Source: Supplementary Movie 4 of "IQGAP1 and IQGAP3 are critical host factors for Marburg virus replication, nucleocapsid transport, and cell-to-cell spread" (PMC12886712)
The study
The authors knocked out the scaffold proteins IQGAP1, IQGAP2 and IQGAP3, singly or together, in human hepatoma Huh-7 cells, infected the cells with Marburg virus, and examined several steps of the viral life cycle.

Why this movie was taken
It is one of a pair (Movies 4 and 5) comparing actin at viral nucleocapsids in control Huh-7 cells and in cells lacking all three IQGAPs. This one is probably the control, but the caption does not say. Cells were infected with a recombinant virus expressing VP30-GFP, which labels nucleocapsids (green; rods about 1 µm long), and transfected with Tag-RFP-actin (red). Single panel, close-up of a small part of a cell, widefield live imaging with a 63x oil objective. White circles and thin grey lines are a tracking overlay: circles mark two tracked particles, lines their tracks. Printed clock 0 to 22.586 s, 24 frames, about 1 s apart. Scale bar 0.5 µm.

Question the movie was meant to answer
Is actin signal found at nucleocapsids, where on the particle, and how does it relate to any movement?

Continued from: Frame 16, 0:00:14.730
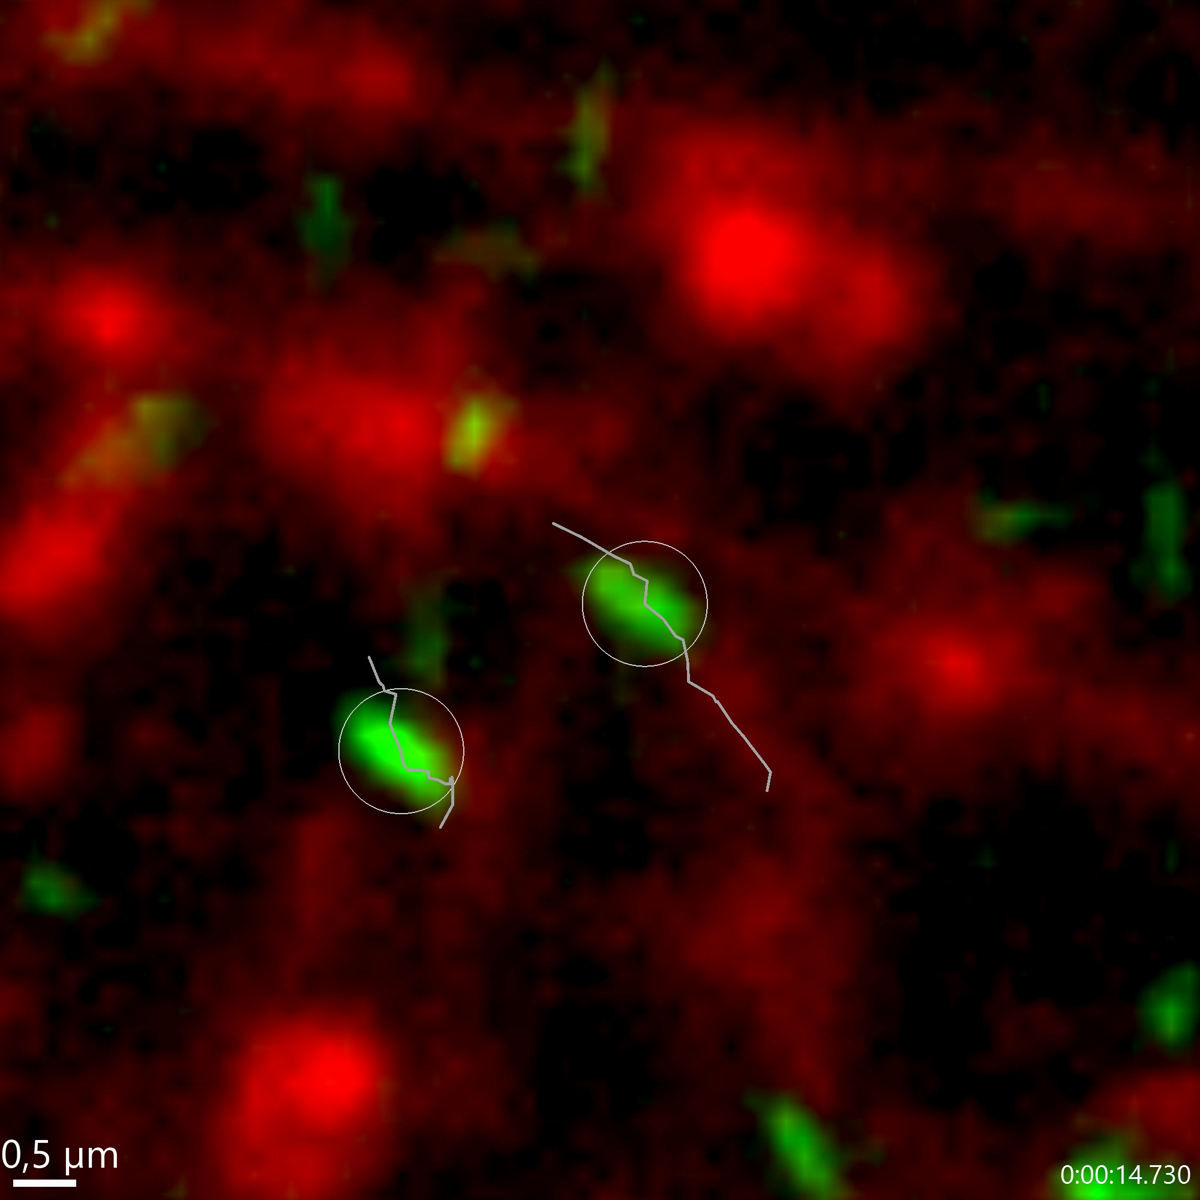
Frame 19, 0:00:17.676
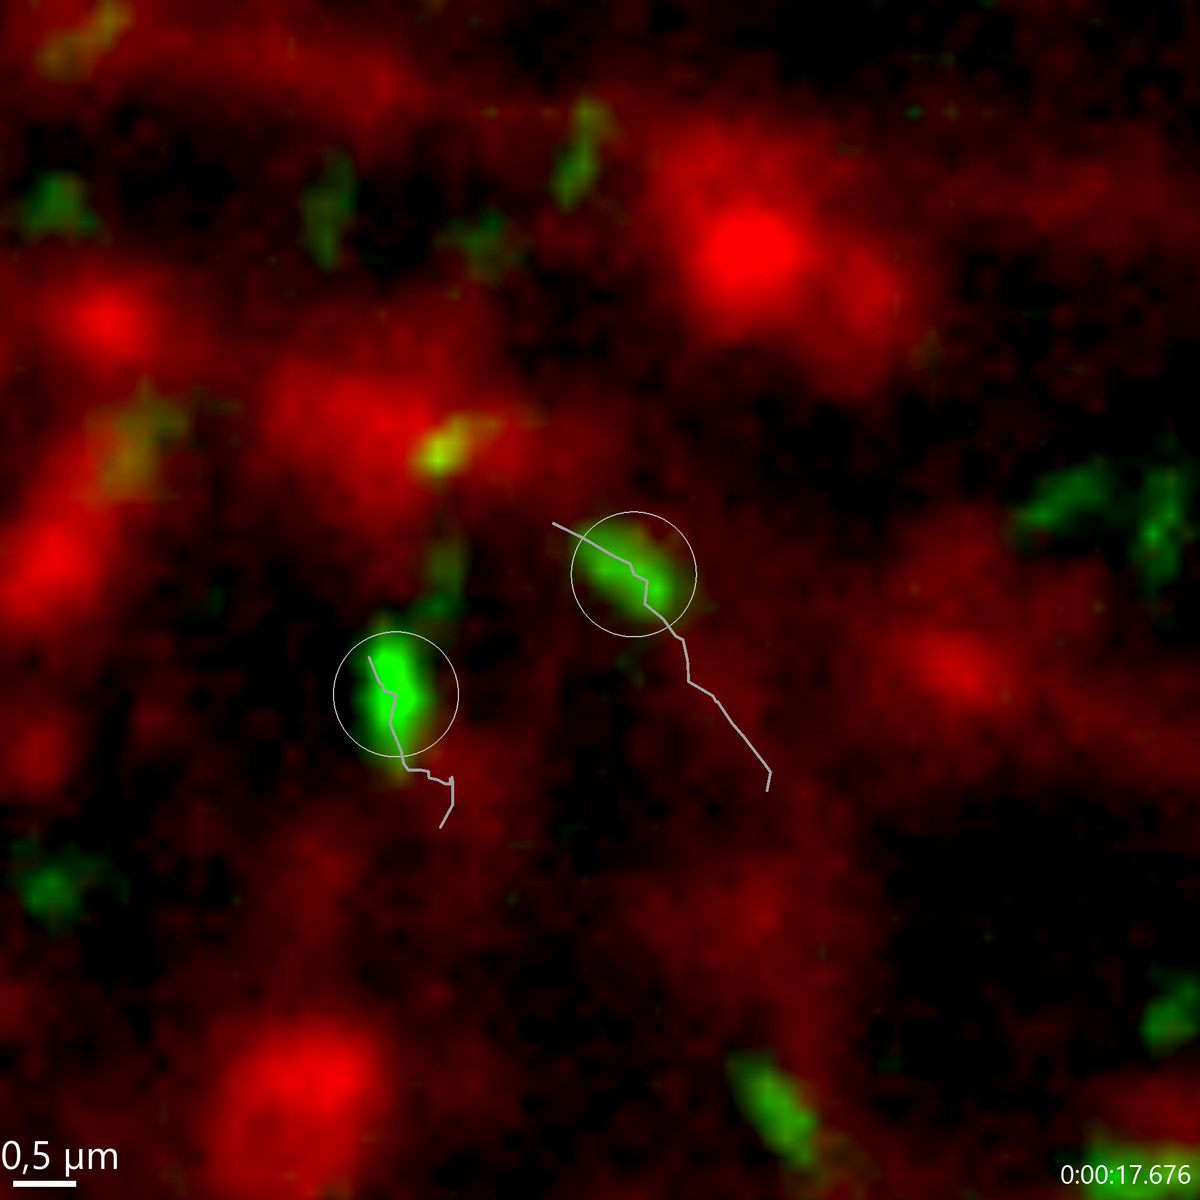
The two tracked nucleocapsids swap behaviour: the one that had been nearly stationary is now clearly transported, while the other slows almost to a stop. The newly moving rod advances about 0.45 µm (0.16 µm/s), fastest in the first second, with its upper end leading and its axis turning into the direction of travel. Its lower end withdraws too, so overlap with the faint neighbour, which travels ahead of it at a similar pace, cannot explain the shift. The actin focus at its rear brightens further as the rod leaves and stays in place behind it. This fits filaments pushing from behind, and their position slightly to one side could also account for the turning.

The other rod steps about 0.2 µm, then barely creeps. Its actin tail keeps filling in behind it, so that the front edge catches up with the rear end during the stall. Tail growth and rod movement are thus linked in place but not second by second.

The untracked rod at the central patch turns and slides about 0.3 µm, still overlapping actin. Another untracked rod travelling near the old wedge now shows actin at its trailing end, with its open side dark.

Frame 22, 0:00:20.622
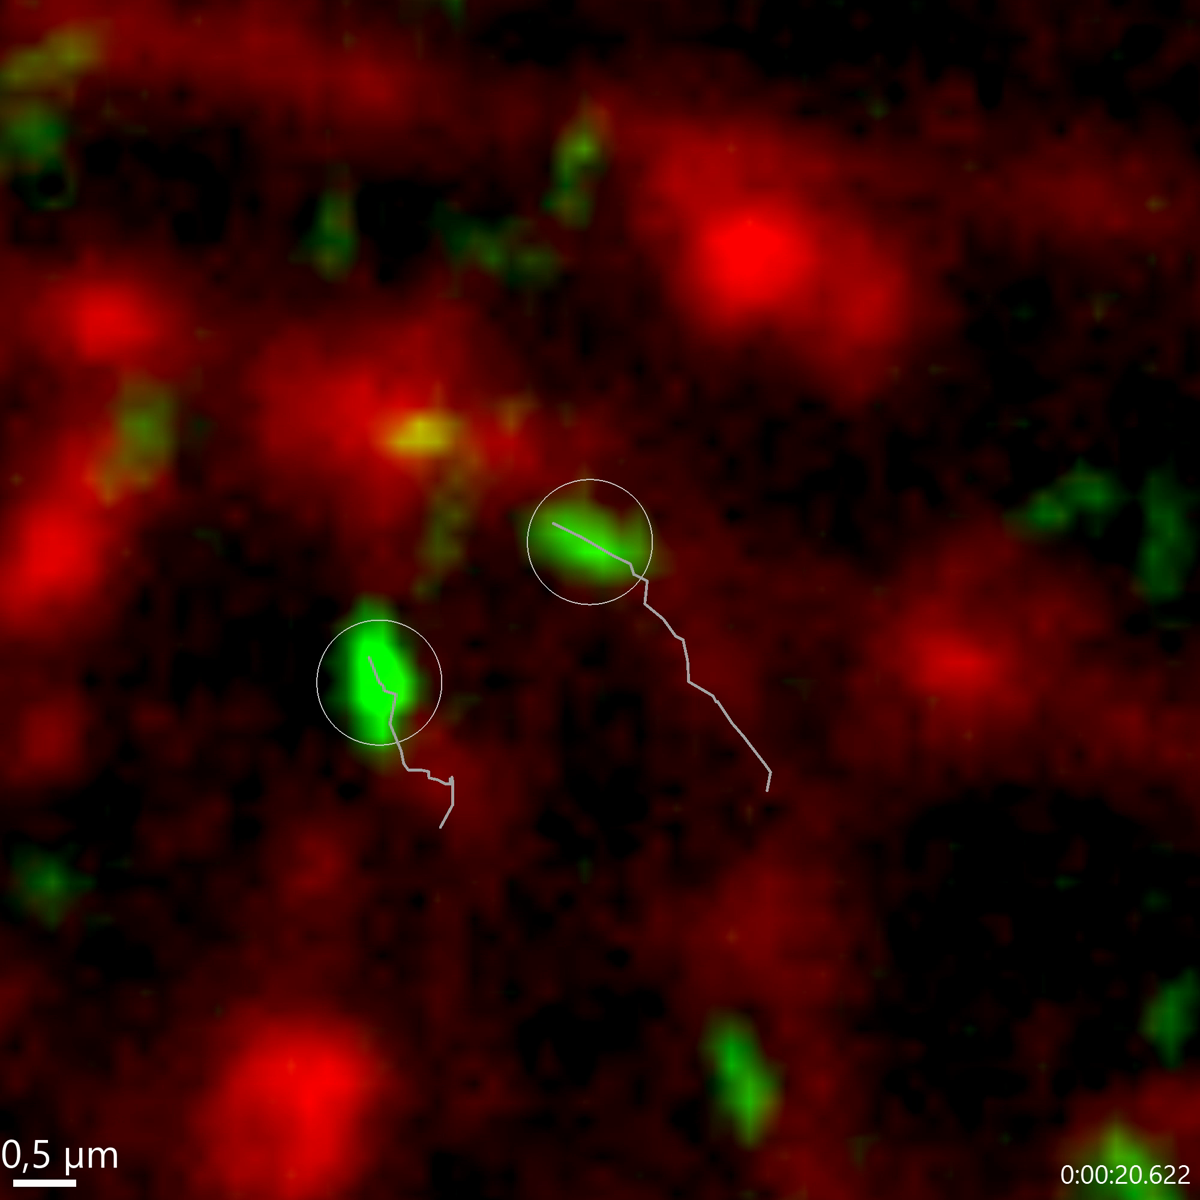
The two tracked nucleocapsids swap again, as expected if each is propelled in bursts by its own local force. The one nearer the cell region's right side leaves its stall and accelerates, with successive one-second steps of roughly 0.1, 0.13 and 0.2 µm. It turns as it goes, its long axis swinging into the new heading toward the edge of the central actin patch, so it is still moving end-first. The actin tail extends with it along the path and signal at its rear end rises modestly, without a compact focus. Haze from the central patch now adds to the signal around the rod, so this newest stretch is less certain than the older tail.

The other tracked rod slows: it gains about 0.1 µm in the first second, then barely creeps. The actin behind it stays put at nearly unchanged brightness, close to its rear end, so actin at the rear does not guarantee movement at each moment.

Near the old wedge, an untracked rod turns and travels about 0.4 µm. A bright actin patch now lies directly behind its trailing end, where signal was low before it passed, so this particle makes a tail as well.

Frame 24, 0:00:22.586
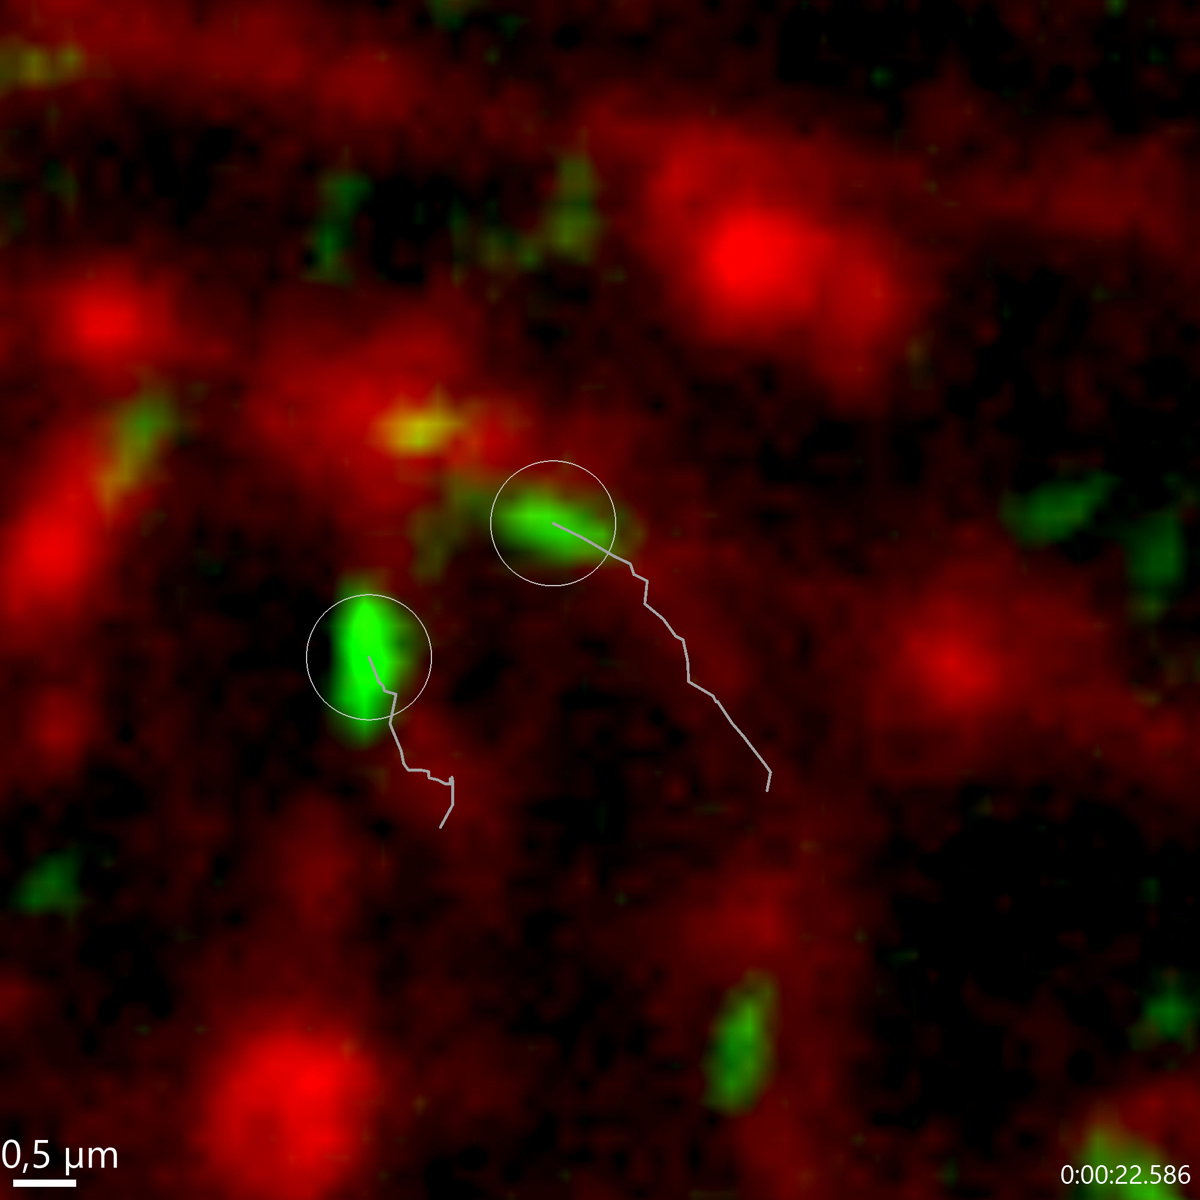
Both tracked nucleocapsids are still transported in short bursts, out of step with each other. The slower one, nearly stalled before, advances about 0.17 µm in the first second and then only 0.05 µm. Its actin stays behind and slightly to one side as a short tail drawn out along the track toward its rear end, and does not brighten with the step.

The nucleocapsid nearer the central actin patch does the reverse, moving 0.08 µm and then about 0.24 µm, though its leading end now meets the faint neighbour, which may inflate that last step. Its tail runs back along the path and is fading at the oldest end, as expected if filaments disassemble there; its newest part merges with haze from the patch. An untracked rod near the old wedge turns and shifts about 0.3 µm, leaving its bright actin tail in place behind it.

Over 22.6 s the tracked rods cover about 2.8 and 1.5 µm net, mostly lengthwise. Actin appears where each has just been and stays there, never as a focus at the leading tip. This is strong evidence for comet-like tails and fits actin-driven pushing, but the movie alone cannot prove the force or show IQGAP's role.

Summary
Marburg nucleocapsids, labelled by VP30-GFP, travel through the cytoplasm as single rods and leave actin tails behind them. In other work, actin polymerizing at one end pushes them toward budding sites (PMC9333320). Here two tracked rods move independently and in bursts.

The rod nearer the cell region's right side travels end-first almost from the start, at about 0.15 µm/s until 5.9 s. It then alternates near stalls with quick steps, slows at 15–18 s, speeds up again and turns toward the central actin patch. It covers about 2.8 µm net, and its tail lengthens with it.

The other rod pivots and overlaps a neighbour until about 12 s while actin gathers on its flank. It begins lengthwise travel at 12–15 s as that actin becomes a focus at its rear, is fastest at 15–18 s (0.16 µm/s), then slows, covering about 1.5 µm net. Its faint neighbour travels off on its own, about 1.2 µm in the last 10 s.

The large actin patches stay in place, so cell drift does not explain the travel. An untracked rod enters the central patch and remains there, while another travels past the old wedge after about 12 s; both leave actin on the route they took.

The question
Largely answered for place, not for cause. Actin is found at the trailing end of both tracked rods and along the path just travelled. For the right-hand rod, each stretch of path stays dim until the rod passes, then rises two- to threefold over several seconds, while cytoplasm beside it changes less. The tail's front edge mostly stays within about 0.1 µm of the rear end; a gap near 0.2 µm follows the jump at 8.8 s and then narrows. The oldest part of the tail fades. For the other rod, actin builds on the flank from about 7 s, reaches the rear end at 14–15 s as travel begins, peaks near 17 s and is left behind. I saw no actin focus at either leading tip.

This placement and order fit pushing by filaments polymerizing at the rear, like the pulsing tails reported at the rear end of Ebola nucleocapsid-like structures (PMC7407605). However, actin does not brighten with each burst and persists during stalls, so the movie does not establish that it drives movement. Widefield stacking in depth also limits claims of contact. IQGAP's role cannot be judged here.

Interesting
1. Bursts are out of step between the rods, most clearly at 15–22.6 s, and the right-hand tail tends to catch up with the rear during stalls. Each particle's motor may switch on and off locally, or each may meet local obstacles. I am sure of the bursts, less so of the catching up, because most gaps are smaller than the optical resolution. Faster imaging of many rods, with and without Arp2/3 inhibition, would test this.

2. Actin overlap alone does not predict transport; actin at the rear may. A nucleocapsid beside the left-hand actin patch overlaps actin throughout yet barely travels, while the right-hand rod crosses actin-poor cytoplasm and leaves a trail there. Dense actin might trap particles, or the overlap may only be in depth. I am moderately sure of the pattern. Three-dimensional super-resolution imaging with an independent actin probe could separate these.

3. The left-hand rod starts sustained travel at 12–15 s, when two things coincide: its faint neighbour draws apart, and actin reaches its rear end. Either might release it, or the focus may be the motor starting. Actin rises on the flank seconds before travel, which favours the second. My confidence is low to moderate, from one case. Measuring the delays from separation and from actin onset to movement, across many rods, would test it.

